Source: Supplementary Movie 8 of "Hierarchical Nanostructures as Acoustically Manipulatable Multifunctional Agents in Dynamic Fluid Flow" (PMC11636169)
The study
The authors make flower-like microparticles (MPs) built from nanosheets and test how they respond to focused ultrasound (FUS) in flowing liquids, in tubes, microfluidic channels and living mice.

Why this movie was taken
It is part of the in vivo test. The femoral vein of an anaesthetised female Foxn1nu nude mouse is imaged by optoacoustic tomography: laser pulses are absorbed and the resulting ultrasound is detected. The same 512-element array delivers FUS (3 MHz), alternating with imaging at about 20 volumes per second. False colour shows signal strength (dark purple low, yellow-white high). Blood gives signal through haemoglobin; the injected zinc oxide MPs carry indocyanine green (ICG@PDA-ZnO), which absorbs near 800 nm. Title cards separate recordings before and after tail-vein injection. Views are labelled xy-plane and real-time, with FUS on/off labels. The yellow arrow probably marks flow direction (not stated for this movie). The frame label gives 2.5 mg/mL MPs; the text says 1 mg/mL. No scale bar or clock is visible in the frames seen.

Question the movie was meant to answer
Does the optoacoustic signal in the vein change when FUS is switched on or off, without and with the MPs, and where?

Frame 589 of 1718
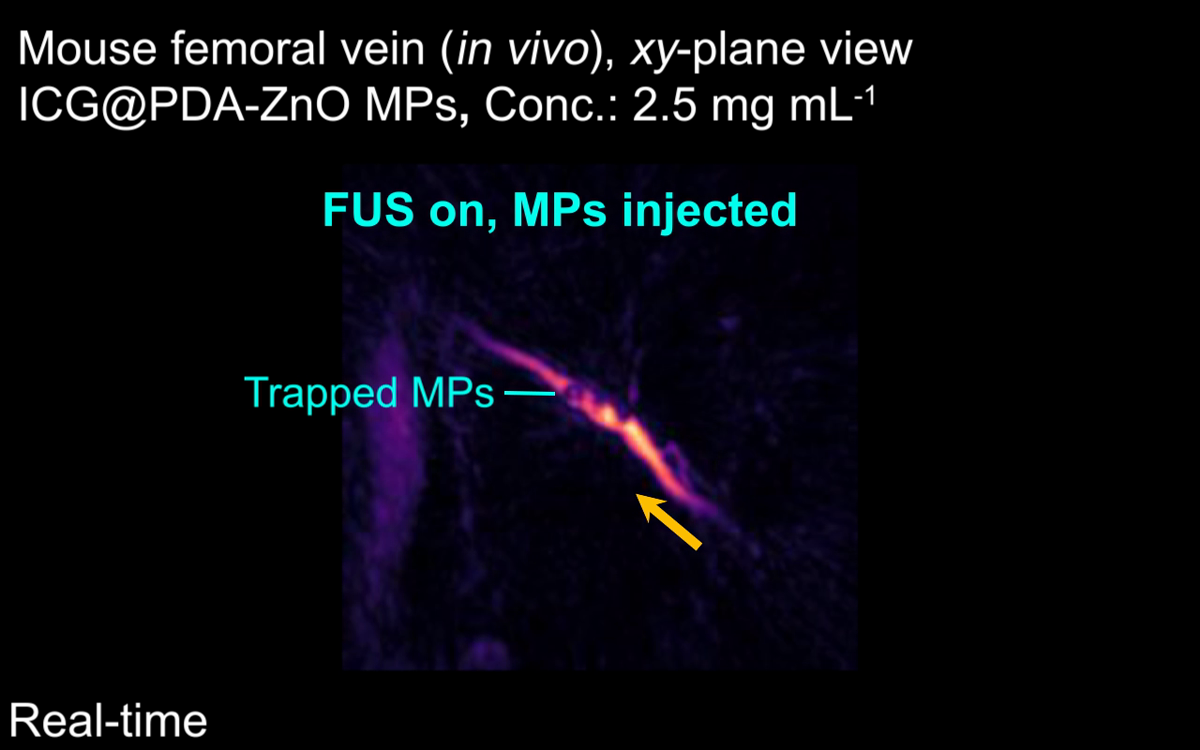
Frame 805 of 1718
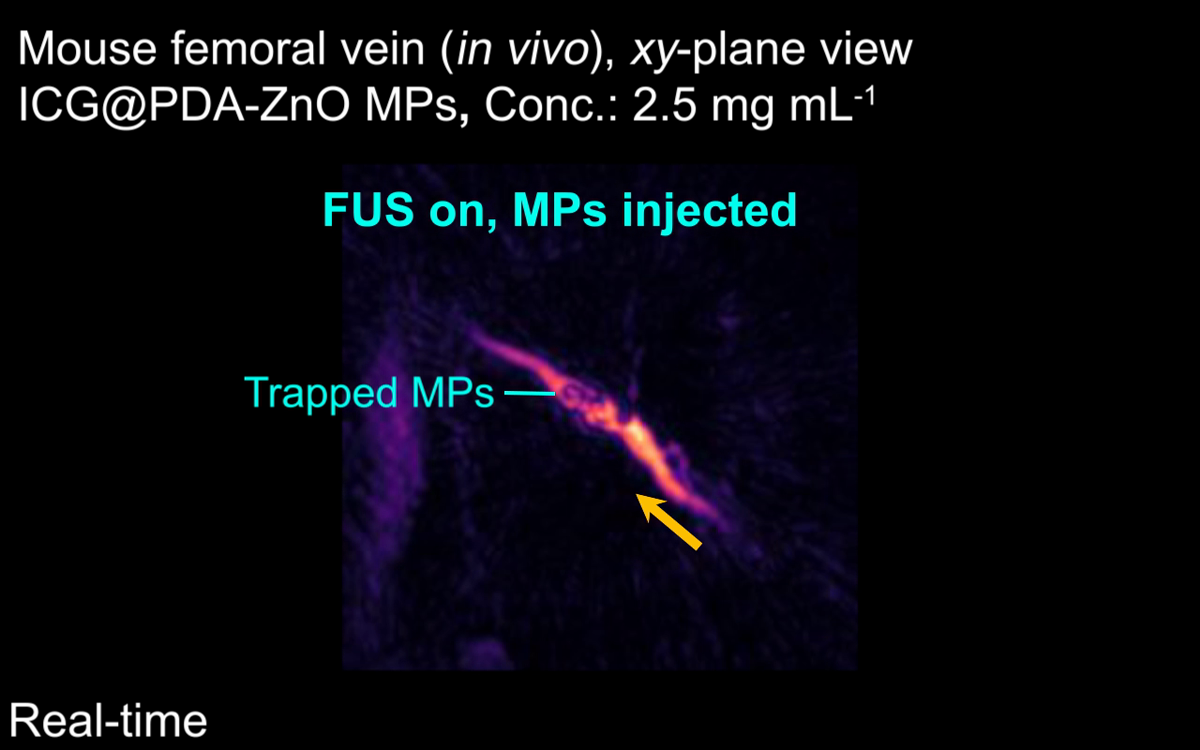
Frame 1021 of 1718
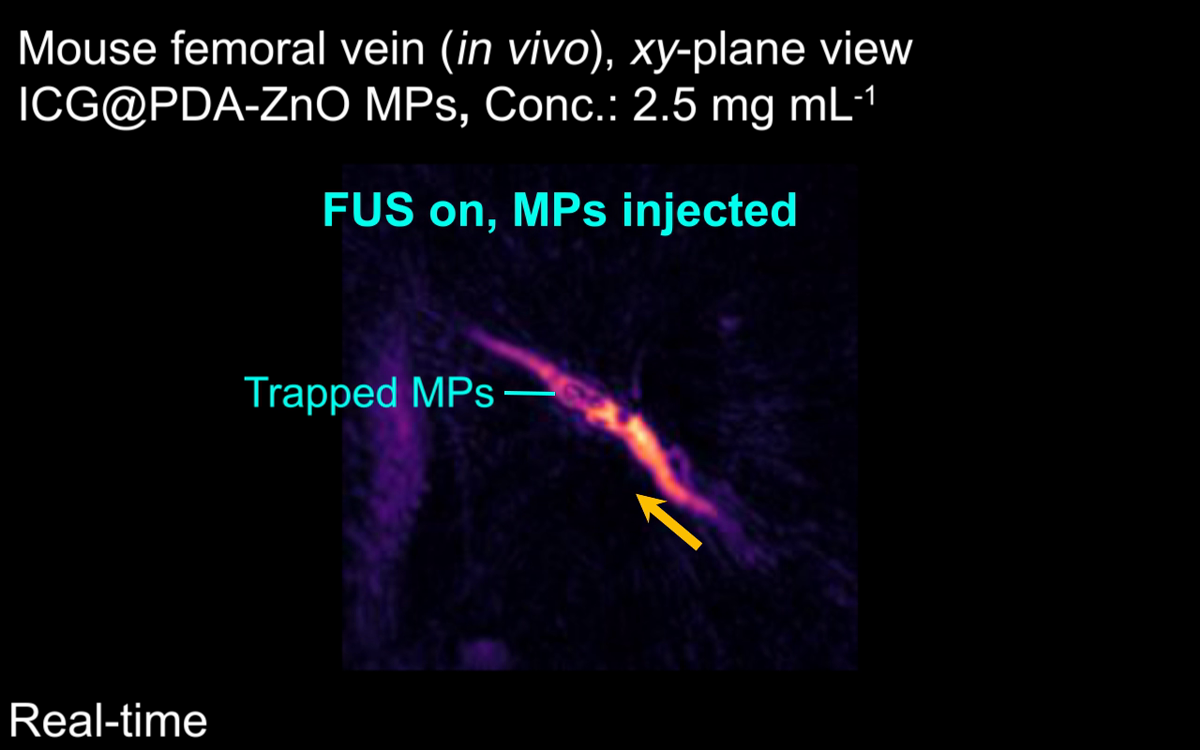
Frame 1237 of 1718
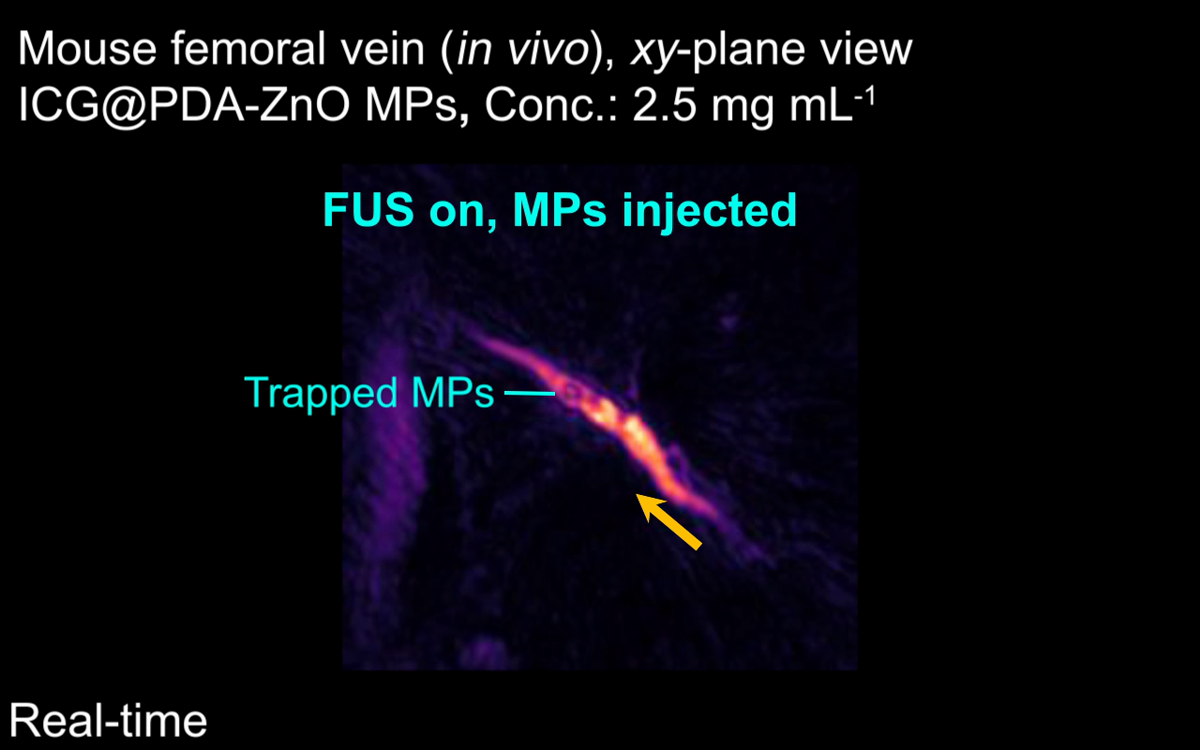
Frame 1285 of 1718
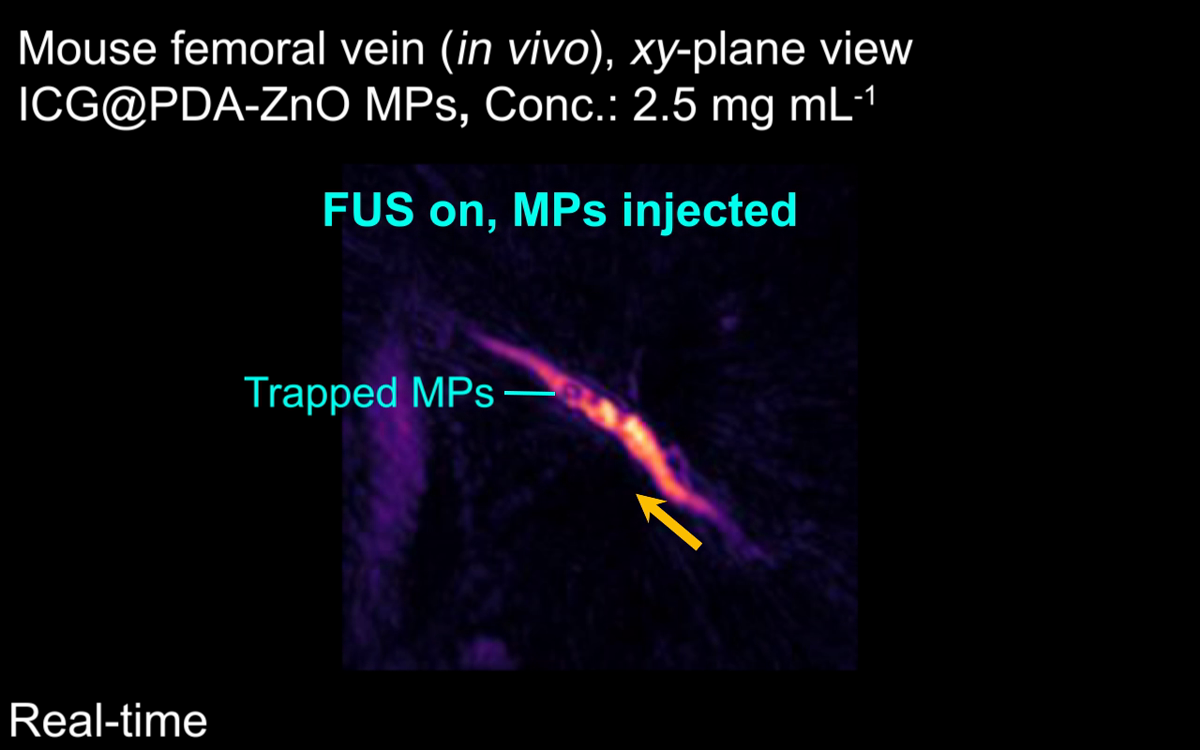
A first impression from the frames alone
The break becomes a dim core with a rim after injection, then passes back through a break before closing. Seen: an open break before the injection label gives way to a stationary dim core with a stronger rim, recognisable by about 616 and largely steady to about 1337. The rim opens on one side, a narrow break returns by about 1445-1471, and the column then fills. Inference: two processes may be superimposed, an ultrasound effect on blood or wall (break) and an added one that supplies the rim, such as particles or dye-rich blood around a region without red cells. The ring disappearing before the break would fit particles being lost first. However, vein signal and width also change around injection, so a wider vein around the same disturbance could produce a rim without particles. The site never outshines its neighbours, which is unexpected for an absorbing cluster unless the detector captures mainly its edges.

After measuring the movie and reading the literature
Dark spot gains a rim as vein widens
In one recording of one mouse, the break that focused ultrasound makes in a leg vein's blood signal becomes a rimmed dark spot while the vein is wide and reopens as it narrows, so the rim labelled as trapped particles may not need particles, which was not tested.

The deciding tests, a vehicle injection or separation of dye from haemoglobin, cannot be run on this movie, so what the rim is made of stays untested. Everything below rests on one sequence in one animal.

Focused ultrasound cuts the blood column in this femoral vein before any particles are given; the authors attribute that to displaced red cells. The change reported by the first reader is real. A closed-minimum measure stays at 0-2 through the open break, climbs to about 29 at frames 1100-1160 and is back at 1.0-1.7 by 1372-1470. An open break of similar length then sits at the same place before the column fills. The core is not strictly stationary: it shifts along the vein while landmarks hold still. By eye, an incomplete hook precedes the injection label, but the measure does not detect it and the label is not an arrival time.

I lean, at about 50%, to a red-cell-poor pocket that a narrow vein cannot pass and a wide vein encircles. Up to 26 px, hole depth follows local width alike on the way up and down (7.8 versus 8.3 at 24-26 px), and the break returns as the focal segment narrows while the upstream vein stays wide. Simulated dark columns switch from break to hole in 3 of 3 sizes. The site is dimmer than its neighbours, whereas 3 of 3 labelled traps in S9 are bright.

Several measurements go against this. Above 26 px the hole is deeper during the fall than the rise. At one equal outer width just upstream, about 27 px, it is 7.7 at one time and 1.0 later. The simulated hole opens at a narrower vein than observed. Three of three dark spheres give no hole under maximum projection (all). The core is also partly refilled in the ring epoch (0.17 to about 0.3 of the upstream peak). Particles therefore keep about 25%. Injection, width and possibly ultrasound state change together: frames 1288-1498 carry no ultrasound label. Frames also look scaled to their own maximum, so absolute brightness is lost.

Fig. 5c already prints the break and the rimmed core and calls the latter a trap. What remains new is small: the association with vein width, the return through a break, and a caution that this recording alone does not show the rim to be particles. It does not touch the bright traps in S7 or S9. No opened movie (0 of 3) repeats the sequence, and none has a single focus in blood.

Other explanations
1. Trapped ICG-loaded particles supply the rim or fill part of the core: 25%. For: a measurable closed ring occurs only from about 640 to 1330, nearly all inside the injection-label epoch; core partly refilled (0.17 to about 0.3); points (a), (b) above. Against: darker than neighbours while S9 traps are bright (3 of 3 labelled foci); hook by eye before the label, though the label is not an arrival time.
2. Band-limited detection, reconstruction or ringing in a wide vessel: 10%. For: concentric rings round a bright spot, Fig. S27a. Against, by eye only: the similarly wide upstream vein has no comparable ring. The measured upstream control is unusable because the side loop is in the box (hole 19-35 at all times).
3. Bubble, wall deformation, clot or heating at the focus: 10%. Not tested. Smooth filling around and after 1500 disfavours a persistent clot.
4. Ultrasound weakened or switched off within the unlabelled 1288-1498 interval, so the late break is a decaying disturbance: 5% as the sole cause. Hole depth already falls by 1200-1285, while FUS is labelled on.

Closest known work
Nearest, opened: PMC11636169 (source). Same: break before and rimmed core after injection, Fig. 5c. Left as new: the association with local width, the return through a break, and the caution that the rim need not be particles.
PMC10658455 (opened as passages): hollow particles trapped at pressure maxima in tubing, incl. pig blood; no in vivo vein ring in the passages seen.
PMC12955934 (opened as passages): related array with hollow particles, mainly heating; no vein ring in the passages seen.
PMC7463700 (abstract opening only): radiation forces separate cells from plasma in a capillary, by standing waves.
PMC8956268 (abstract opening only): microbubble manipulation in zebrafish vessels.
The papers the source cites for red-cell displacement (refs 44, 45) were not identified or opened.

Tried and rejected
- First ring score locked onto the vein edge in narrow epochs; replaced by hole filling.
- Local widening by ultrasound alone before injection: focal FWHM 12.9 to 18.0 by 440-487, but by outer width the focus rose 16.9 to 20.3 and the upstream vein 20.6 to 23.4. Not secure.
- Whole-image drift: rejected. The branch registration moves by up to 8.9 px after 1540; the branch is faint and I do not trust it, but it is a reading against zero motion late in the movie, after the ring has gone.
- Hole depth vs width: Spearman 0.83 with outer width at s118-132, 0.52 with upstream width; frames are autocorrelated, so p values are not used.
- Upstream hole control contaminated by the side loop; S7 hole measurement void, wrong crop.

